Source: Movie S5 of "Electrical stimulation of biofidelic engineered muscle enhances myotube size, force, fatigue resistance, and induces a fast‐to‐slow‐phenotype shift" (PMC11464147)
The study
The authors grow 3D muscle tissues from primary human skeletal muscle cells and dermal fibroblasts (20:1) in a fibrin and Matrigel hydrogel. Each tissue is suspended between two parallel elastic polymer (POMaC) wires in the Biowire II platform. They examine how culture time, chronic electrical stimulation and a drug affect the tissues.

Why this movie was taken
It is a representative example of the raw recording used for contractility measurements, in which wire position is tracked over time. A tissue is field-stimulated at 1 Hz between parallel carbon electrodes and filmed at 10× under UV light. The methods give 350 nm excitation, a 470 nm emission filter, 37°C and 4 ms pulses. The blue signal is light from the wire, not a stain or reporter in the cells. Single panel. The tissue's age, whether it was chronically stimulated, frame interval and scale are not stated; no clock or scale bar is visible in the frames supplied.

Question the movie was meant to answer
Does the wire's position or shape change during 1 Hz stimulation and, if so, by how much and with what timing?

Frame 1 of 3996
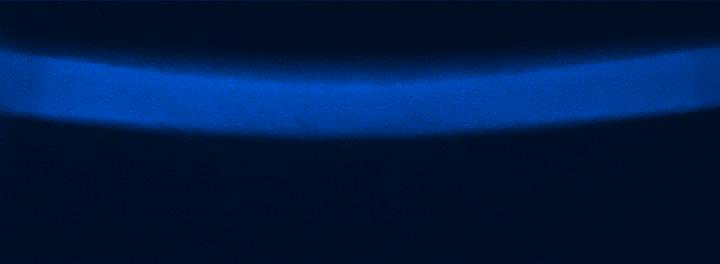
The muscle tissue itself is dark here; what we see is its force gauge, one of the two autofluorescent POMaC wires it hangs between. In such tissues, myoblasts fuse into multinucleated myotubes aligned between the anchors, while fibroblasts and myotubes compact the fibrin–Matrigel and pull the tissue tight around the wires. Each 4 ms field pulse should depolarise myotube membranes directly, with no nerve needed. In skeletal muscle, the voltage sensor Cav1.1 then opens RyR1, calcium leaves the sarcoplasmic reticulum and binds troponin, and myosin pulls on actin until SERCA pumps the calcium back. At 1 Hz, a mature tissue should have time to twitch and relax between pulses, bending the wire inward and letting it spring back. Tracking the wire therefore tests whether excitation becomes force, how much and how fast.

At this moment the wire is already bowed in a smooth, shallow arc, deepest near mid-span. The tissue is probably holding it under load, presumably pulling toward the convex side. That would be mostly passive tension from compacted matrix and cell traction, but one frame cannot separate this from a twitch in progress or a wire that was bent beforehand. This position is only a provisional reference; active contraction has yet to be shown.

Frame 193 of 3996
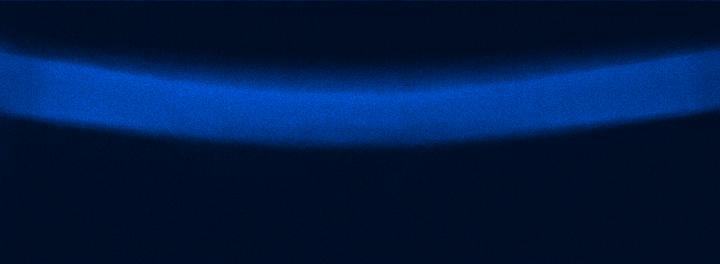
The muscle tissue is now contracting and relaxing. It pulled its wire inward, in the direction of the existing bow, let it return to its starting position, and is now partway through a second pull. Mid-span moved by roughly a quarter of the wire's thickness at peak, and the ends of the visible stretch only about a fifth to a third as far, so the wire is bending under load rather than drifting with the stage.

The first pull began near frame 18 and peaked about 20 frames later, while the return took close to 100 frames and tapered off, leaving a quiet interval before the next deflection. That asymmetry fits a twitch: myotubes release calcium quickly, while SERCA reuptake, cross-bridge detachment and elastic recoil of wire and matrix take longer. The second pull began about 166 frames after the first, so this frame catches rising force, at roughly three-quarters of its peak. Two pulls are too few to confirm pacing.

The first frame now looks close to the relaxed state, making its residual bow probably passive tension.

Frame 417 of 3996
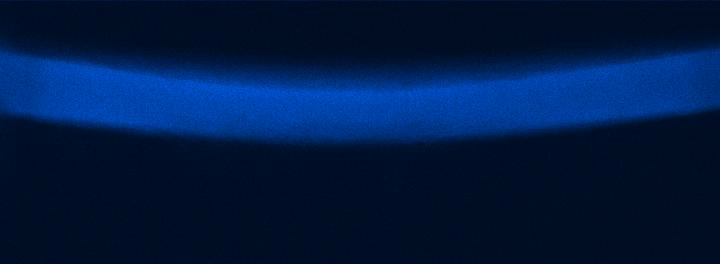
The muscle tissue is relaxing from a fresh twitch: the wire's mid-span has sprung about two-thirds of the way back from its latest peak, again about a quarter of a wire thickness. Before that pull, the tissue let the wire settle onto a quiet plateau, then drove it inward within about 20 frames. The return is several times slower and flattens near rest, so active force has largely decayed before the next pull and twitches show little sign of fusing.

The rapid rise fits synchronous calcium release across many myotubes. The long tail probably reflects slower calcium clearance and cross-bridge detachment, with viscoelastic drag from the matrix; wire motion cannot separate these.

Twitch onsets recur about 166 frames apart, which would be one second if each pulse evokes one twitch. On that basis the myotubes need only about 0.11 s to reach peak pull.

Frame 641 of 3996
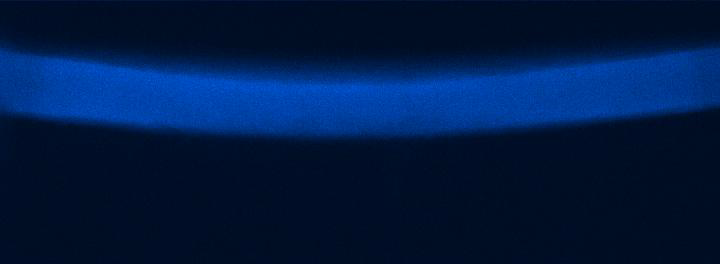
The muscle tissue is almost fully relaxed after completing one twitch, and the wire has returned to within a few per cent of the twitch from its earlier resting bow. The tissue finished the previous relaxation, rested for at least 40 frames, then pulled mid-span inward by about a quarter of a wire thickness in about 20 frames. The ends of the visible stretch moved only about a fifth to a third as far.

Force then faded in stages: only about a tenth was lost in the first dozen frames after the peak, half was gone after about 36, and the rest tapered over another 60 or so. Early on, calcium still bound to troponin probably keeps cross-bridges cycling; force falls faster once SERCA has lowered calcium and myosin detaches. The earlier twitches begin their fall just as slowly, so the rounded peak is probably real.

If about 166 frames is one second, half-relaxation takes roughly 0.22 s, leaving a quiet interval before the next pulse. The repeatable baseline argues against twitch fusion or building contracture, and supports reading the residual bow as non-twitch tension or pre-existing wire shape.

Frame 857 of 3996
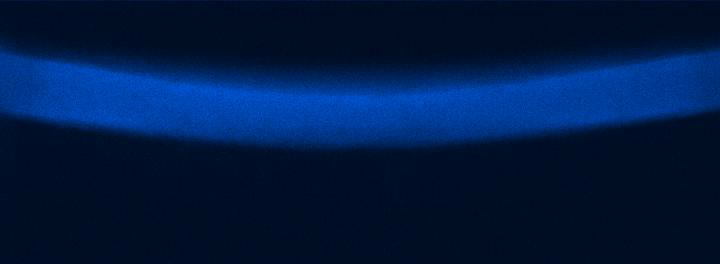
The muscle tissue is under load again in a new twitch, having first completed a full contraction and relaxation cycle. The tissue rested until at least frame 677, then had pulled mid-span inward by about a quarter of a wire thickness by frame 713. About two-thirds of that deflection was gone 36 frames later, and by frame 785 the wire was within a tenth of its baseline, settling fully by frame 821. Now it is displaced nearly as far as at frame 713, with the ends of the visible stretch again moving only a fifth to a third as far.

The myotubes are still building force here, at roughly four-fifths of peak. The onsets remain about 166 frames apart.

Returning fully to rest suggests SERCA clears enough calcium for cross-bridges to detach before the next pulse. The similar pull hints at reloaded calcium stores without obvious fatigue.

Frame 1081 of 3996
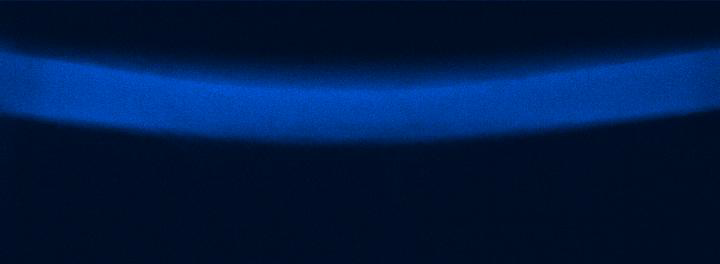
The muscle tissue is relaxing from its latest twitch, with about two-thirds of mid-span deflection gone. It first finished relaxing from the twitch caught at frame 857, with the wire almost at rest by 955 and flat from 976 to 997. By 1018 the myotubes were partway through the next pull, displacing the wire about 40% of the way, and the strongest sampled pull came at 1039, about a quarter of a wire thickness.

Frame 913 matches the present relaxation phase, which fits an interval near 166 frames. The pull takes about 20 frames from onset to peak, about 0.12 s if each interval is one second.

Force again falls slowly at first, with only about a tenth lost in the first dozen frames after the peak, before it drops more steeply. That supports the early shoulder, consistent with calcium still bound to troponin. The restored baseline again argues against twitch fusion.

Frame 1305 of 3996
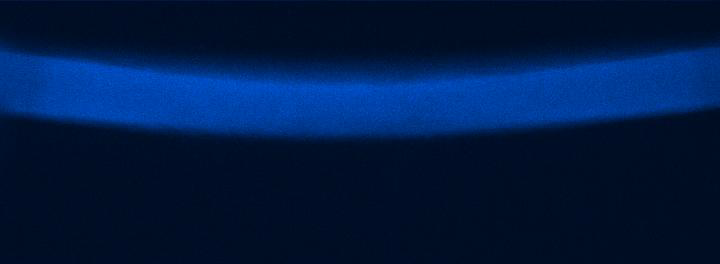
The muscle tissue has nearly finished relaxing from a further complete twitch. After releasing the load present at frame 1081, it held the wire at its resting bow from about 1137 to 1179. By 1200 the myotubes had pulled mid-span inward by about a quarter of a wire thickness, matching the previous strongest sample. Nearly all force arrived within 21 frames, roughly 0.13 s if one cycle is one second, and the pull at 1200 is at its peak.

About three-quarters of the deflection remained at 1221, over half had gone by 1242, and the remainder tapered through 1284 to near rest now. The slow start to the fall could reflect lingering troponin-bound calcium, slow cross-bridge detachment, or myotubes peaking slightly out of step.

The similar twitch size and restored baseline show no clear fatigue or rising resting tension so far, suggesting calcium release and SERCA reuptake still balance each cycle.

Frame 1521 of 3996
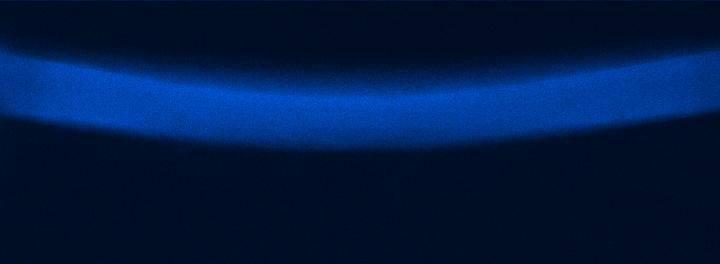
The muscle tissue is generating force again, probably still on the rising side of a twitch, having completed another full cycle. It was at rest at frame 1341, had pulled the wire inward by about a quarter of its thickness by 1377, and lost roughly two-thirds of that by 1413. The wire was back near its resting bow by 1449 and stayed there through 1485.

This sequence closely repeats frames 677–857, shifted by 664 frames. Four intervening twitches would make each cycle about 166 frames, supporting regular pacing, though no pulse marker is visible.

On that spacing, the tissue is now about 20 frames earlier in the twitch than at 1377, yet the pull is already nearly as large. Force therefore appears to rise quickly and stay high briefly, consistent with synchronous calcium release followed by cross-bridges cycling while troponin remains calcium-bound. The repeated amplitude and baseline still show no clear fatigue or contracture.

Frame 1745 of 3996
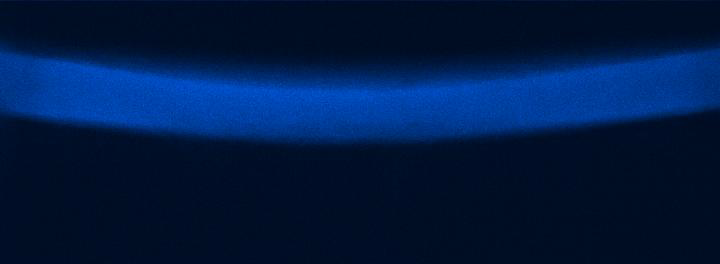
The muscle tissue is relaxing from another complete twitch, with about two-thirds of the wire's peak deflection now gone. After the contraction at frame 1521, it let the wire recoil, with most of the deflection lost by 1577 and a small tail fading through 1619 to rest at 1640–1661. The myotubes had pulled mid-span a little under half of the way inward at 1682, and reached the strongest sampled pull, about a quarter of a wire thickness, at 1703.

Frames 1577 and 1745 show nearly the same relaxation phase, which again fits a cycle near 166 frames and confirms that 1521 caught rising force. That pull was already about four-fifths of peak, which supports a steep rise into a brief plateau, with pull staying above nine-tenths of its maximum for about 20 frames. Lingering troponin-bound calcium could sustain it.

The sequence closely repeats frames 976–1081, four apparent twitches earlier. Such repeatability suggests calcium release and reuptake, and cross-bridge recruitment, remain steady, with no clear fatigue or contracture.

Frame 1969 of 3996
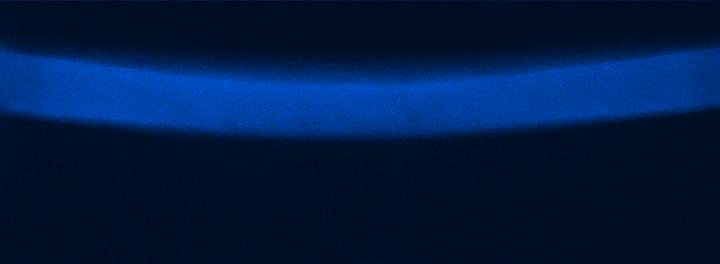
The muscle tissue has finished another twitch and is resting, with its wire back within a few per cent of the usual bow. It shed the last of the previous contraction by 1801 and stayed quiet through 1843. By 1864 the myotubes had pulled mid-span inward by about a quarter of a wire thickness. About a quarter of that was gone at 1885, somewhat over half at 1906, and nearly all by 1948. On a 166-frame cycle, half-relaxation again takes about 0.2 s.

This repeats frames 1179–1305, four apparent twitches earlier, in timing and baseline, and nearly in size. After twelve cycles the pull is only about 4% smaller than at the start, so calcium release and SERCA reuptake probably still nearly balance, with no clear fatigue or rising resting tension. Such regularity suits pacing better than irregular spontaneous twitching, but wire motion alone cannot prove it.

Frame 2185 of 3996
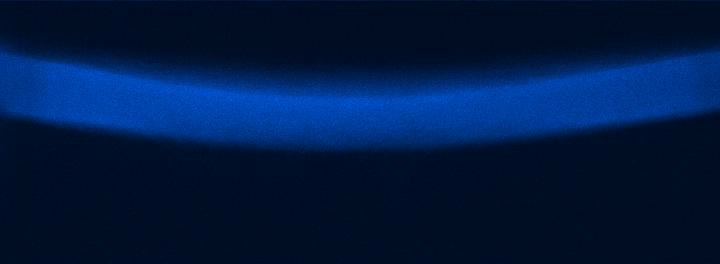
The muscle tissue is in the next twitch, late in force rise, after completing another contraction and full release. It rested through frame 2005, had bent the wire inward by about a quarter of its thickness by 2041, and shed roughly two-thirds of that by 2077. The wire was almost back at baseline by 2113 and rested through 2149. The present pull is slightly smaller than at 2041.

This matches the sequences ending at 857 and 1521, each 664 frames apart, so timing and baseline have held over about thirteen cycles and size has slipped by only a few per cent. Calcium release and clearance probably still nearly balance, though the wire cannot report calcium directly.

On a 166-frame cycle, this phase falls only about five frames after the near-half pull at 1682, yet the pull is now over four-fifths of peak. Force must therefore rise steeply, as expected if most myotubes activate nearly together.

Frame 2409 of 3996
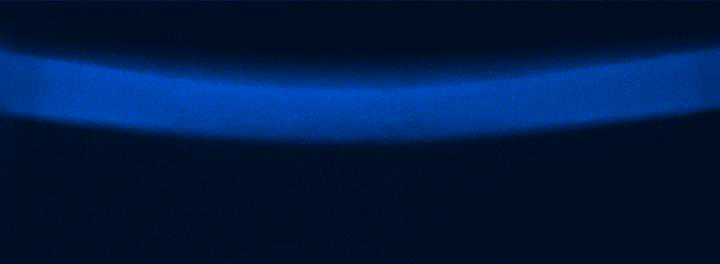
The muscle tissue is relaxing from another complete twitch, with about two-thirds of the wire's peak deflection gone. After the contraction at frame 2185, it let the wire recoil until only about 15% of the pull remained at 2262, then settled to its usual bow and was at rest by 2325. By 2346 the myotubes had already pulled mid-span a little over half of the way inward. The strongest sampled pull came at 2367, again about a quarter of a wire thickness, and roughly a third of that was lost by 2388.

The matching rising-phase samples at 1018, 1682 and 2346, 664 frames apart, catch slightly more force each time, while this one is also slightly further into relaxation than frame 1745. Rise and fall have both moved earlier with little change in peak, so the sampling is probably catching a later twitch phase rather than a stronger contraction. My 166-frame cycle was therefore slightly too long, by about a tenth of a frame.

The steep climb fits near-synchronous myotube activation, and the restored baseline still shows no clear fatigue or contracture.

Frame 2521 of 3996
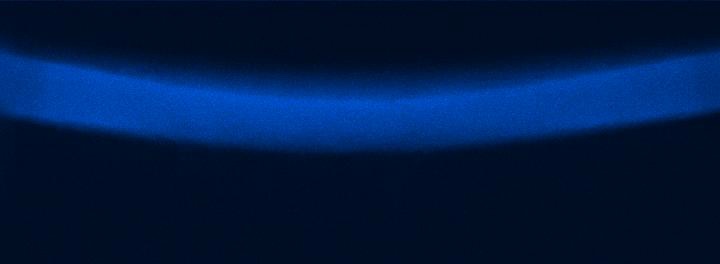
The muscle tissue has rested and fired again. It shed the last third of the previous twitch, leaving about 15% of the deflection at frame 2428 and only a trace by 2446, then held the wire at its usual bow to at least 2502. Only 19 frames later, the myotubes have pulled mid-span inward by about a quarter of a wire thickness, close to peak.

That quiet stretch fills about a third of an apparent cycle, so active force has decayed well before the next pull. Shifted back one cycle of about 166 frames, the resting wire at 2502 falls roughly 10 frames before the half-developed pull at 2346. If twitches repeat faithfully, the climb from a tenth to nine-tenths of the pull takes only about 0.07 s, assuming one cycle is one second. This steepness strengthens the case for near-synchronous activation and calcium release across many myotubes. Electrical-to-mechanical delay remains unmeasurable without a pulse marker. The peak is about 5% smaller than in the first cycles, a decline too slight to call clear fatigue, and the baseline shows no contracture.

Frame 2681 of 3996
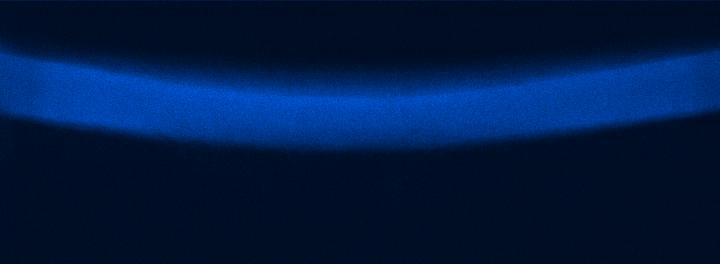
The muscle tissue has completed another relaxation and is pulling again, late in force rise. After the pull at frame 2521, the wire lost roughly a quarter of its deflection by 2548, about two-thirds by 2574 and nearly 90% by 2601. The myotubes then left it at its usual bow from 2628 to 2654, and by now have bent mid-span about four-fifths as far as at 2521.

Deflection halved about 40 frames after 2521, or 0.25 s if a cycle lasts one second, and slightly less from the true peak, which comes a few frames later. The slow start to the fall fits cross-bridges still cycling while troponin holds calcium.

On a cycle of about 166 frames, this is about six frames earlier in the twitch than 2521, consistent with the smaller pull. Comparison with rest at 2502 implies most force developed within about 14 frames, again pointing to near-synchronous activation. The baseline still shows no contracture.

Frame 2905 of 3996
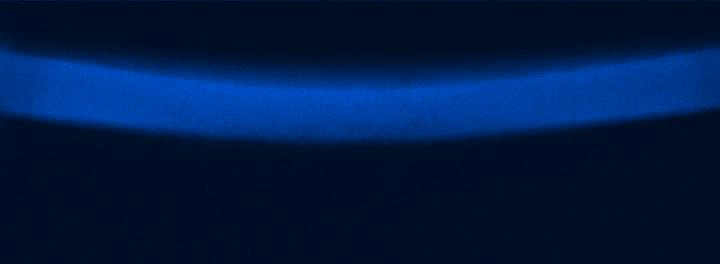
The muscle tissue is partway through relaxing from another complete twitch, with roughly two-thirds of the wire's mid-span deflection gone. It shed the last of the previous contraction to a trace by about frame 2779 and rested through 2821. By 2842 the myotubes had pulled the wire a little under half of the way inward, and the strongest sampled pull came at 2863. About a third had gone by 2884, and two-thirds by now.

This repeats frames 2325–2409 three apparent cycles later, supporting a cycle near 166 frames. After about 17 cycles the peak is only about 5% smaller than at the start and the baseline is steady, so calcium release and clearance probably still nearly balance without clear fatigue.

Half-relaxation takes about 36 frames from the true peak, or 0.22 s if a cycle is one second. In other work, engineered human muscle twitches about twofold slower than adult human muscle (PMC4337710); slower SERCA uptake or cross-bridge detachment in these cultured myotubes could explain it, as could tissue viscoelasticity. Pulses at about 2 Hz would therefore probably catch the tissue before full relaxation, although that is not tested here.

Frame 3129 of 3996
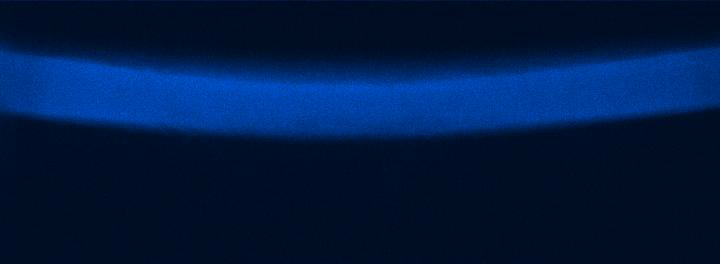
The muscle tissue has finished another twitch and is almost fully relaxed, its wire back within a trace of the usual bow. It had already released the earlier load by frame 2961 and was still essentially at rest at 3003. Only 21 frames later, the myotubes had pulled mid-span inward by about a quarter of a wire thickness. About a quarter of that was gone at 3045 and roughly 60% at 3066, with a slow tail since.

Rest at 3003, set against the partial pull at 1018, again fits a cycle of about 165.9 frames. One cycle earlier, about five frames later in the twitch, the pull was already a little under half. Provided twitches repeat, nearly half the force arrives within about 0.03 s at 1 Hz, consistent with near-synchronous calcium release.

Half-relaxation still takes about 0.2 s, so calcium clearance, cross-bridge detachment or tissue viscoelasticity probably limits the return. Peak and baseline show no clear fatigue or contracture.

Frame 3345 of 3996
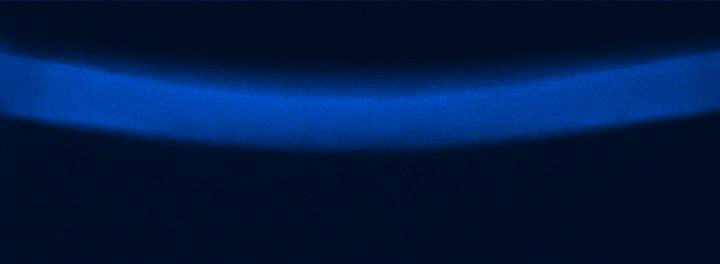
The muscle tissue is pulling again, on the rising side of a new twitch, after another complete twitch and release. It was still resting at frame 3165, and by 3201 had drawn mid-span inward by about a quarter of the wire's thickness. A little over a third of that remained at 3237, only a trace at 3273, and the wire was at its usual bow by 3309.

On a cycle of about 165.9 frames, the present pull falls roughly 22 frames earlier in the twitch than 3201, yet is only slightly smaller. Force therefore stays near peak for about 20 frames, or 0.12 s at 1 Hz, rather than forming a sharp spike. Myotubes peaking slightly out of step or cross-bridges cycling on troponin-bound calcium could each sustain this rounded peak.

After about 20 cycles, the restored baseline and similar pull still show no clear fatigue or contracture.

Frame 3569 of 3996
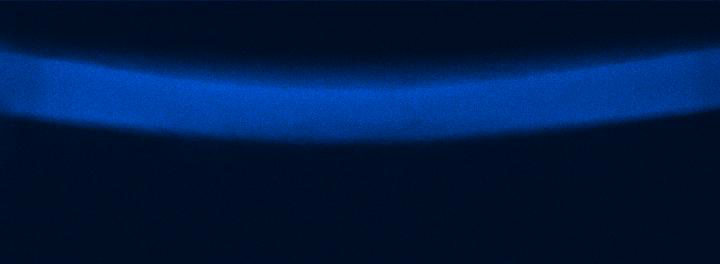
The muscle tissue is relaxing again, with roughly two-thirds of the latest twitch's wire deflection gone. From the twitch caught rising at frame 3345, about two-thirds of the peak pull was gone by 3401 and about 85% by 3422, and the wire was at its usual bow by 3485. The myotubes had pulled mid-span about half of the way inward by 3506 and by about a quarter of a wire thickness by 3527. About a third of that had gone by 3548.

On a 165.9-frame cycle, frame 3345 falls about five frames later in the twitch than 3506, so it caught force already about four-fifths developed, and some 16 frames earlier than 3527, which is moderately stronger. That supports a steep rise followed by a rounded peak, probably sustained by calcium still bound to troponin or by myotubes peaking slightly out of step.

Half-relaxation still takes about 0.2 s at 1 Hz. Unchanged timing and baseline, and a peak only about 5% below the first cycles, suggest that calcium release and SERCA reuptake remain nearly balanced after about 21 cycles, without clear fatigue or contracture.

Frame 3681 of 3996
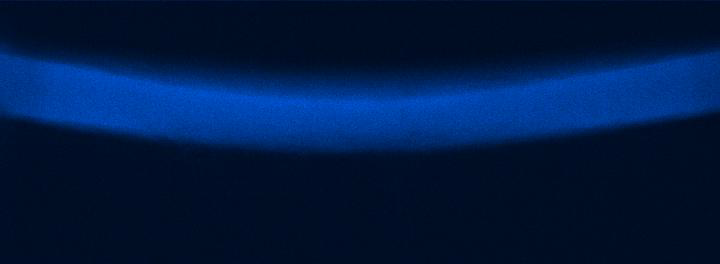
The muscle tissue has completed another relaxation and is contracting again, close to peak force. The third of the deflection left at frame 3569 fell to about 15% by 3588 and to a trace by 3606. The tissue then settled to its usual bow and was still at rest at 3662, and within 19 frames the myotubes drew mid-span inward by about a quarter of a wire thickness, while the ends of the visible stretch moved only a fifth to a third as far.

This repeats the rest at 2502 and pull at 2521, 1,160 frames earlier, or seven apparent cycles of about 165.8 frames. The same onset phase and a closely similar pull strengthen the case for pacing, with calcium release and clearance probably still nearly balanced and no clear fatigue or contracture.

Contraction and release together fill roughly 100–115 frames, or 0.6–0.7 s at 1 Hz, which again puts incomplete relaxation near 2 Hz, although this recording does not test that.

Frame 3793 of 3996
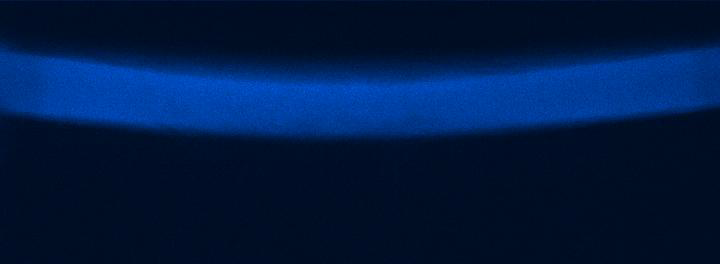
The muscle tissue has finished this twitch and is resting, probably about 35–45 frames before the next one if the 165.9-frame cycle holds. At 3681 and 3700 the wire's mid-span was pulled almost equally far inward. This shows within one twitch the rounded peak of about 20 frames that I had inferred by comparing different cycles, with a slightly higher maximum between the two samples. Cross-bridges probably keep force up while troponin still holds calcium; myotubes peaking slightly out of step could also broaden it.

Force then fell steeply. A little over half the deflection remained at 3718, under a third at 3737, about 15% at 3756 and only a trace at 3774, and the wire is now within a few per cent of its usual bow.

Half-relaxation took about 42 frames from 3681 but only about 23 from 3700; the peak lies between them, about 36 frames before the half-way point, so 0.22 s at 1 Hz is the fairest estimate. The restored baseline, as in earlier cycles, shows no contracture.

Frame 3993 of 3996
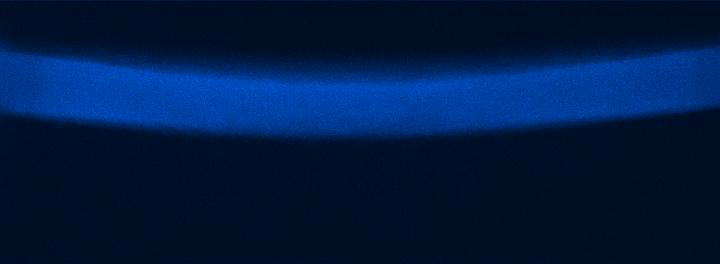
The muscle tissue has produced one last complete twitch and is resting again, probably only several frames from the next. The myotubes were still quiet at frame 3826 but had pulled the wire's mid-span inward by about a quarter of its thickness at 3860, when the 165.9-frame cycle predicted. About 40% of that remained at 3893 and about an eighth at 3926, and the usual bow was back by 3960.

By that cycle, 3860 falls between the phases of 3681 and 3700, and its pull is similar. A much higher missed maximum is therefore unlikely, which supports a broad peak, although cross-bridge cycling and slight myotube asynchrony remain indistinguishable.

Over 24 cycles, the tissue shows quick pulls, slower releases and full rests. The pull has shrunk by only about 5%, so calcium release and SERCA reuptake probably kept pace; the loss could be slight fatigue or slow matrix or wire creep. There is no fusion or contracture. Such regularity suits 1 Hz pacing, but without pulse marks or calibration, capture, latency and absolute force stay unproven, as does the cause of the resting bow.

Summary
The muscle tissue turns each contraction into a bend of the elastic wire it hangs on. Field pulses should depolarise the myotubes; calcium release then lets myosin pull, and SERCA reuptake and elastic recoil restore the wire. The cells stay dark, so only this mechanical output is seen.

The tissue starts at rest (frame 1), begins its first twitch near frame 18, and repeats until frame 3993: 24 evenly spaced twitches with no extra or skipped ones. The cycle is 165.9 frames, steady to within about a frame, or 1 s if each pulse evokes one twitch. On that assumption, the pull climbs from a tenth to nine-tenths in about 0.07 s, peaks about 0.11 s after onset, stays above nine-tenths for about 0.12 s, is half gone about 0.22 s after peak, and is nearly all gone 0.6–0.7 s after onset. Over some 24 s the twitch shrinks by only about 5% and the resting bow creeps by about 2% of a twitch, with no clear fatigue, fusion or contracture.

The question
Yes, both position and shape change. Mid-span moves inward by about a quarter of the wire's thickness (0.2–0.3, depending on where its soft edges are drawn), while the ends of the visible stretch move only a fifth to a third as far, so the bow deepens and then recovers. Frame 1 shows rest, 2521 a near-peak pull, 1081 mid-relaxation, and 3129 and 3993 the return to baseline; every cycle has a steep pull and slower release. In the companion brightfield 1 Hz movie both wires move toward each other at each twitch, which supports reading this motion as inward.

The movie answers this clearly for relative size, waveform and regularity, but only partly overall. Without scale, clock or pulse marks, it cannot give micrometres, force, absolute times, latency or proof that each pulse was captured. Seconds here assume 1 Hz capture.

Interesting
1. The wire is bowed even at rest, and a twitch adds a little under half the bow visible in this field. Resting tension may therefore exceed twitch force. The bow is certain; its cause is not. Blebbistatin would reveal myosin-based tone, and cutting the tissue would show any bend the wire keeps without load.

2. Relaxation is about six times slower than contraction. Immature SERCA handling, slow myosin detachment or viscoelastic matrix could each limit it. Other engineered human muscle peaks in about 0.11 s and half-relaxes in about 0.15 s, and thyroid hormone speeds both (PMC9745484). The asymmetry is certain; the cause is open. Imaging calcium with wire motion would separate them: force outlasting calcium would point away from SERCA. Stepping pulses from 1 to 5 Hz would test my guess that fusion begins near 2 Hz, where nearly a fifth of the pull would remain at the next one.

3. Twitch size never climbs and slips by only about 5%, much of it in the first ten cycles. Calcium stores may refill almost fully each time, with little potentiation, or the tissue may have been near steady state before filming; the small decline could be slight fatigue or creep of matrix or wire. I am confident of the trend, not its reason. Recording from the first pulse after a long rest, then testing paired pulses, would distinguish these.

